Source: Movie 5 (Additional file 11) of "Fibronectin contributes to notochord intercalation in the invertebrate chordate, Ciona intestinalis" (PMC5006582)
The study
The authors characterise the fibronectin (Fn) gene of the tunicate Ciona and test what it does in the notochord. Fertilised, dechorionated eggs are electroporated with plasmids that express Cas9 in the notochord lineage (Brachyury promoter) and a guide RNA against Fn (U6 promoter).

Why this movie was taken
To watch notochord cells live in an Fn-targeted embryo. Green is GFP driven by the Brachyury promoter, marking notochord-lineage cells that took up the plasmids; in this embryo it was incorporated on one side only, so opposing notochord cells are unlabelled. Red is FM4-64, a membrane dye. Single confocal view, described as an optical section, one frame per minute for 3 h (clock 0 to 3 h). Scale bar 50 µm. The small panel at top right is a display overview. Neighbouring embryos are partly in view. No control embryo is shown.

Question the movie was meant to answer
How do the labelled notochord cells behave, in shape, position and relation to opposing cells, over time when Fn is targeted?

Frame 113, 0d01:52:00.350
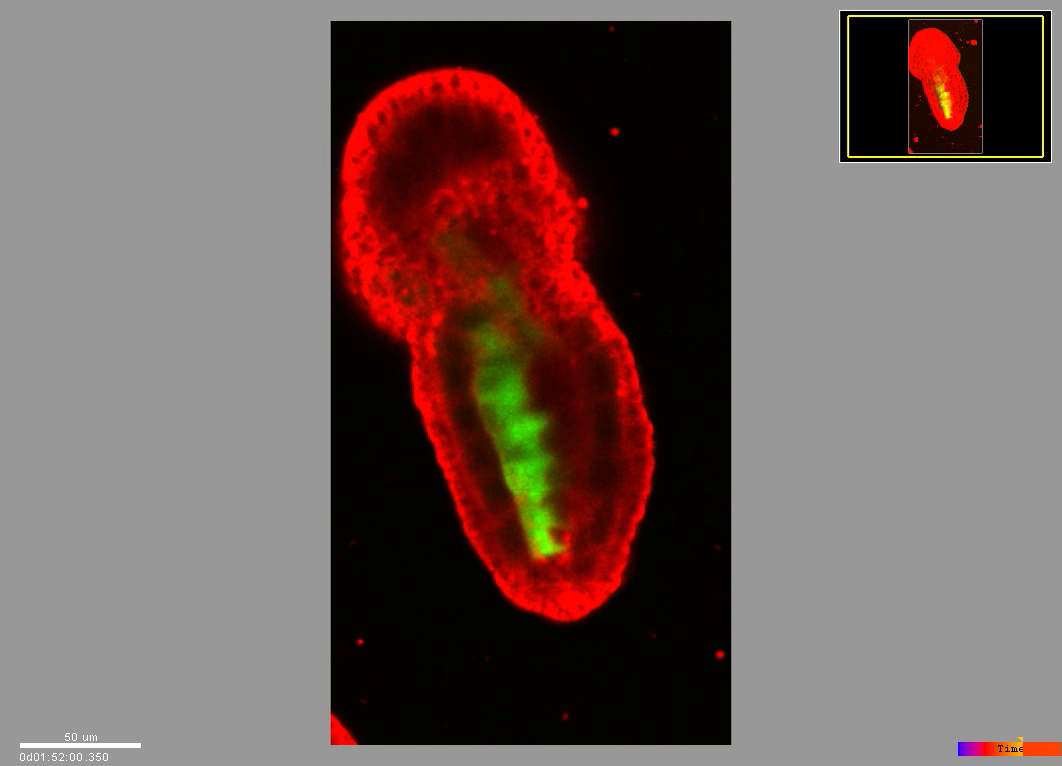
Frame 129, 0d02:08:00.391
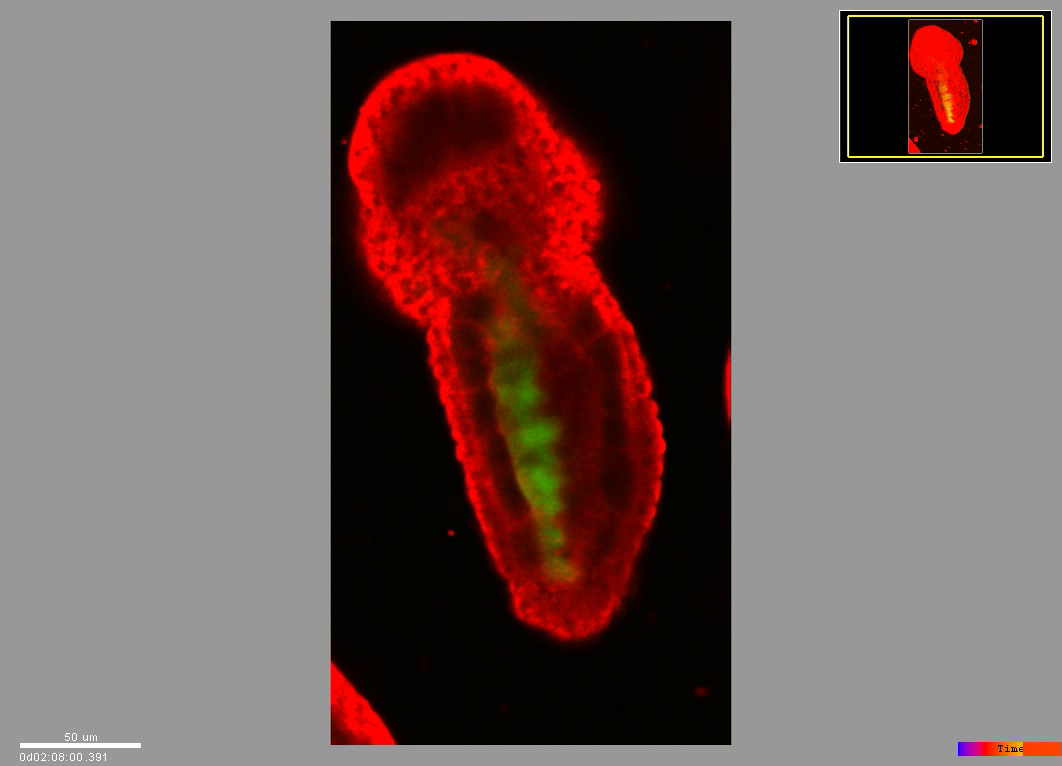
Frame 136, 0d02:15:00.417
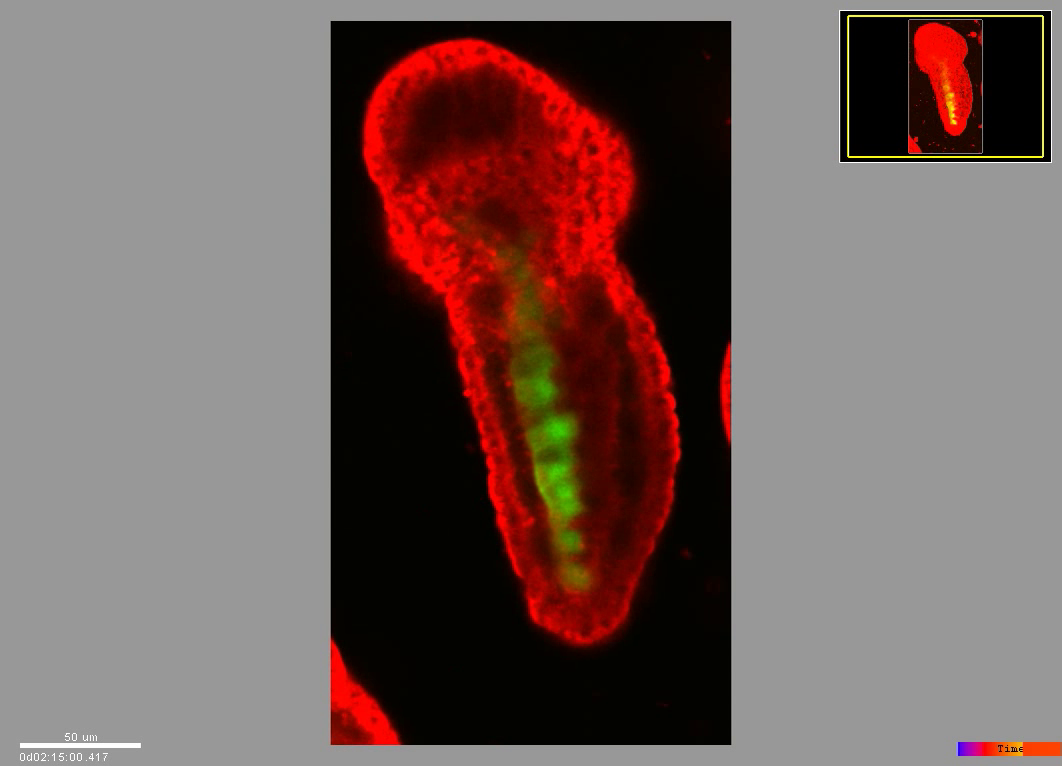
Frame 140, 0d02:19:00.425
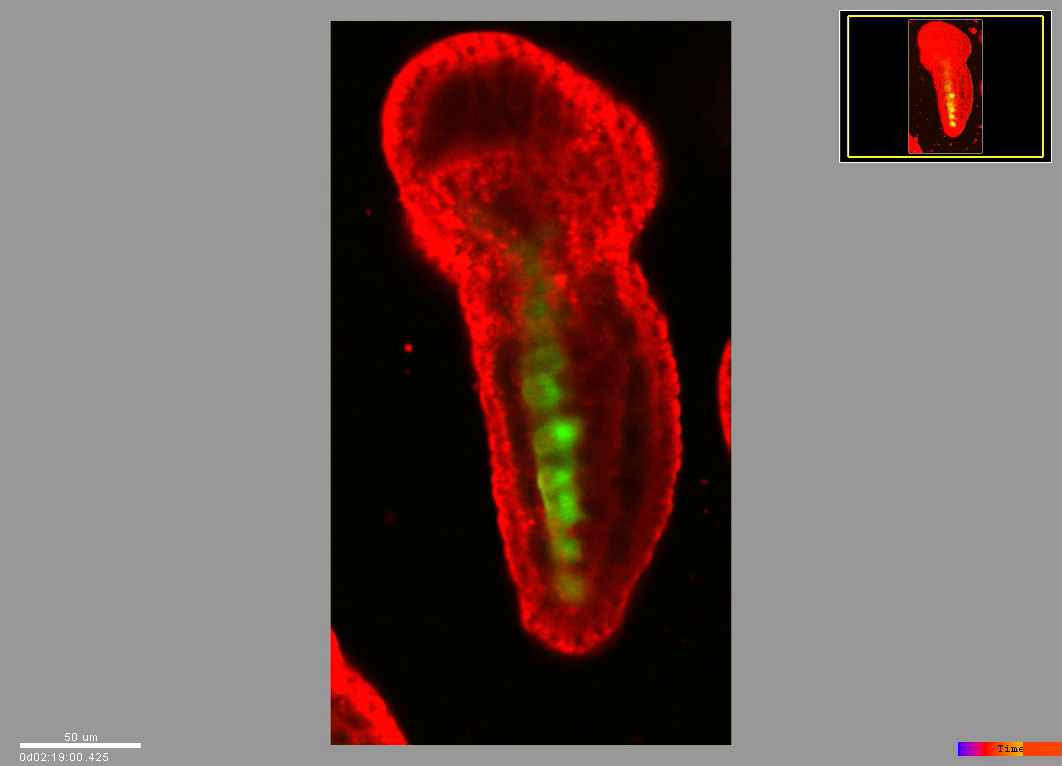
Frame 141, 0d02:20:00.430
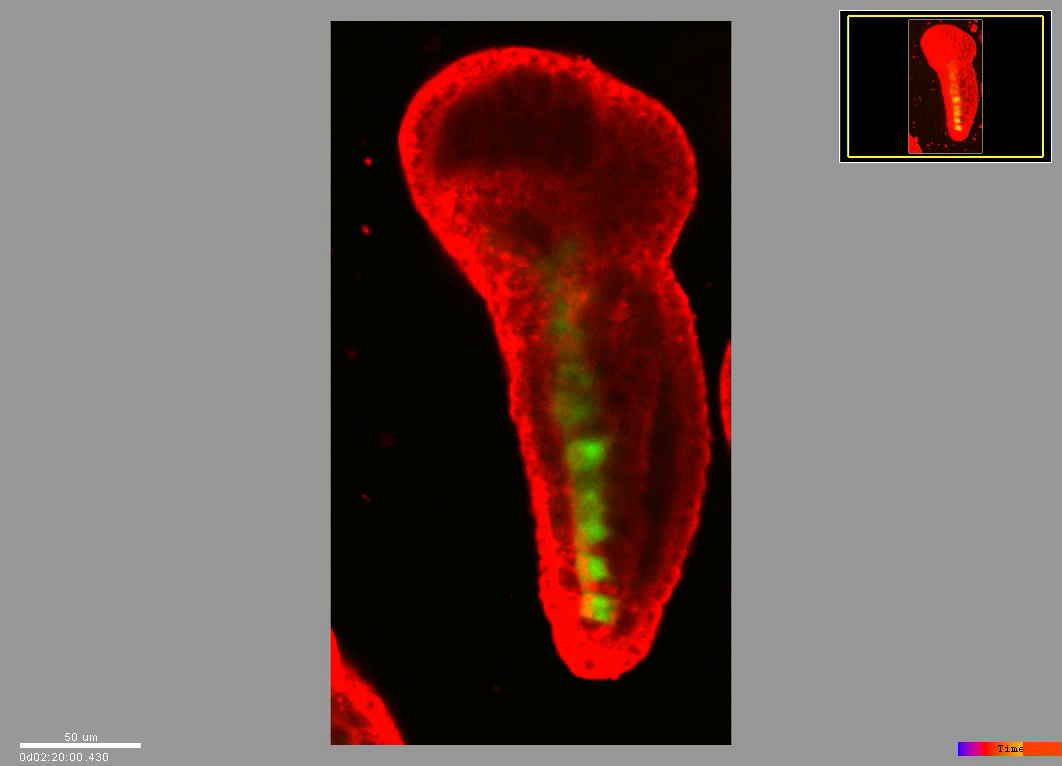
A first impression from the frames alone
The posterior notochord segment spreads far more than the embryo although few labelled cells visibly cross. Seen: by my notes' measurements, spacing from the bright cell to the rearmost cell rises from about 50 µm (1:52) to 72 µm (2:34) and about 80 µm (3:00), with cell order unchanged. Between 1:52 and 2:34 the embryo gains about 42 µm (232 to 274), and this short segment supplies about 22 µm of it. Most labelled cells stay offset to one side. Known: notochord extension is normally tied to mediolateral intercalation. Inference: either unlabelled partners enter between labelled cells from the midline side, or the tail stretches the column passively. Extension concentrated where gaps open favours local insertion over uniform stretching. Part of the apparent change around 2:20 could come from the body roll.

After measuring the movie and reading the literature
Rear notochord lengthens; cells and gaps both grow
In one sea squirt embryo with fibronectin targeted in its notochord, the rear row of five labelled cells lengthens by about two thirds while dark gaps between them clear and mostly widen, an arrangement that also appears in the paper's own untargeted control, so it looks like ordinary cell interleaving.

What could not be tested comes first. Unlabelled cells inside the gaps cannot be seen, because FM4-64 does not resolve membranes there. There is no control movie, and muscle could not be followed past about frame 130. The cause of the lengthening is therefore inferred.

The basic measurement holds in this one embryo. Spacing from the bright cell to the rearmost cell, four gaps away, rises from about 48 µm at 1:52 to 70 µm at 2:34 and 81 µm near 3:00, with order unchanged. Body roll at 2:20 adds only about 2.5 µm. The comparison with whole embryo length, which gains 18%, is diluted by the trunk; the tail outline gains about 28% by 2:34, against about 45% for the segment. The rear is not special: by 2:19 the stretch ahead of the bright cell has gained 38%, against 31%.

Is extension concentrated in gaps? Only in part. My first answer, almost entirely gaps, came from single frames across the roll and was wrong. With five-frame means after the roll, gaps gain 36% and labelled cells 12%; depending on the edge level, gaps gain 31-36% and cells 11-20%. Three of four gaps widen in the projection, and one of three inner cells nearly doubles while two do not lengthen. In the main optical view the difference is smaller (27% against 16%). Which of cells or gaps led before the roll differs between the two files.

This leans towards interleaving with unlabelled partners over uniform stretch, without excluding mixed stretch. Spikes reach medially first, then the rear two or three cells become blocks with dark gaps. The paper's own GFP-only control shows labelled blocks alternating with unlabelled gaps, and known biology includes both intercalation and later cell lengthening. In a second targeted embryo three rear blocks are separated by gaps, but their spacing grows only about 6% in 20 minutes, so strong spreading is not shown to repeat.

The paper figures this embryo only to 2:27 and says its protrusions fail and retract, while also saying rear cells in targeted embryos often intercalate fully. The later frames fit the second statement at the rear, in two or three cells of one embryo. That does not overturn the paper's conclusion: Cas9 activity in these cells is unknown. I score this as an ordinary case with a small tension in how one figure is read.

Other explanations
1. Mixed or passive stretch of a column whose partners are already in place, about 30%. For: cells (+12 to +20%) and gaps (+31 to +36%) both lengthen after the roll; the forward stretch extends similarly; the tail outline lengthens; left muscle lengthens about 10-12% from 113 to 129, like the rear segment's 9.5% then (by eye). Against: gaps exceed cells at all three edge levels in both files, and 2 of 3 inner cells do not lengthen in the projection. Fibres, muscle and epidermis were not compared late.
2. Tilt, roll or focus as main cause of the total spacing, about 5%. Against: total steps only about 2.5 µm at the roll, with a smooth rise on both sides. The roll does distort the cell/gap split, so comparisons across it are not valid.
3. Optical deepening of gaps (gain steps at frames 110 and 123; focus) mistaken for widening, about 5%. Local and raw profiles agree, but this cannot be excluded for half-height widths.
4. Tail bending, under 5%: the column lies on the concave side, where bending should shorten it (inference).
5. Retraction into a stable bilayer, the paper's reading of Fig. 5j'. It explains loss of spikes; it does not by itself predict gaps about one cell wide, but is not excluded.

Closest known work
Nearest: PMC5006582 (opened; source): same embryo, protrusions reported, rear intercalation reported in fixed embryos. Left as new: only the spacing and cell/gap measurements in this one movie, including the part after 2:27.
PMC4892338 (opened passages; review): intercalation into a single file lengthens the notochord, then cells lengthen along the axis. Both processes seen here are therefore known.
PMC2966392 (opened passages): EGFP-mosaic controls with labelled and unlabelled cells in a line; no strain measurement in the passages read.
PMC7661463 (opened passages; review): intercalation, then contractile-ring elongation.
PMC3913557 (search result only, not opened): cell elongation drives notochord growth.

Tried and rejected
Rejected after re-test: 'late extension almost entirely in gaps' and 'cells first, then gaps', both from single frames straddling the roll (corrected by). Rejected: extension confined to the rear. Failed runs: first kymograph, first outline, first version of the edge re-test (error). Muscle strain usable only to about frame 130. Membranes in gaps not resolved. MOESM9 measured after first being judged by eye; it does not support strong spreading. Main-file outline late in the movie not used because neighbours touch the tail. No positive control for detecting an inserted unlabelled cell was possible.

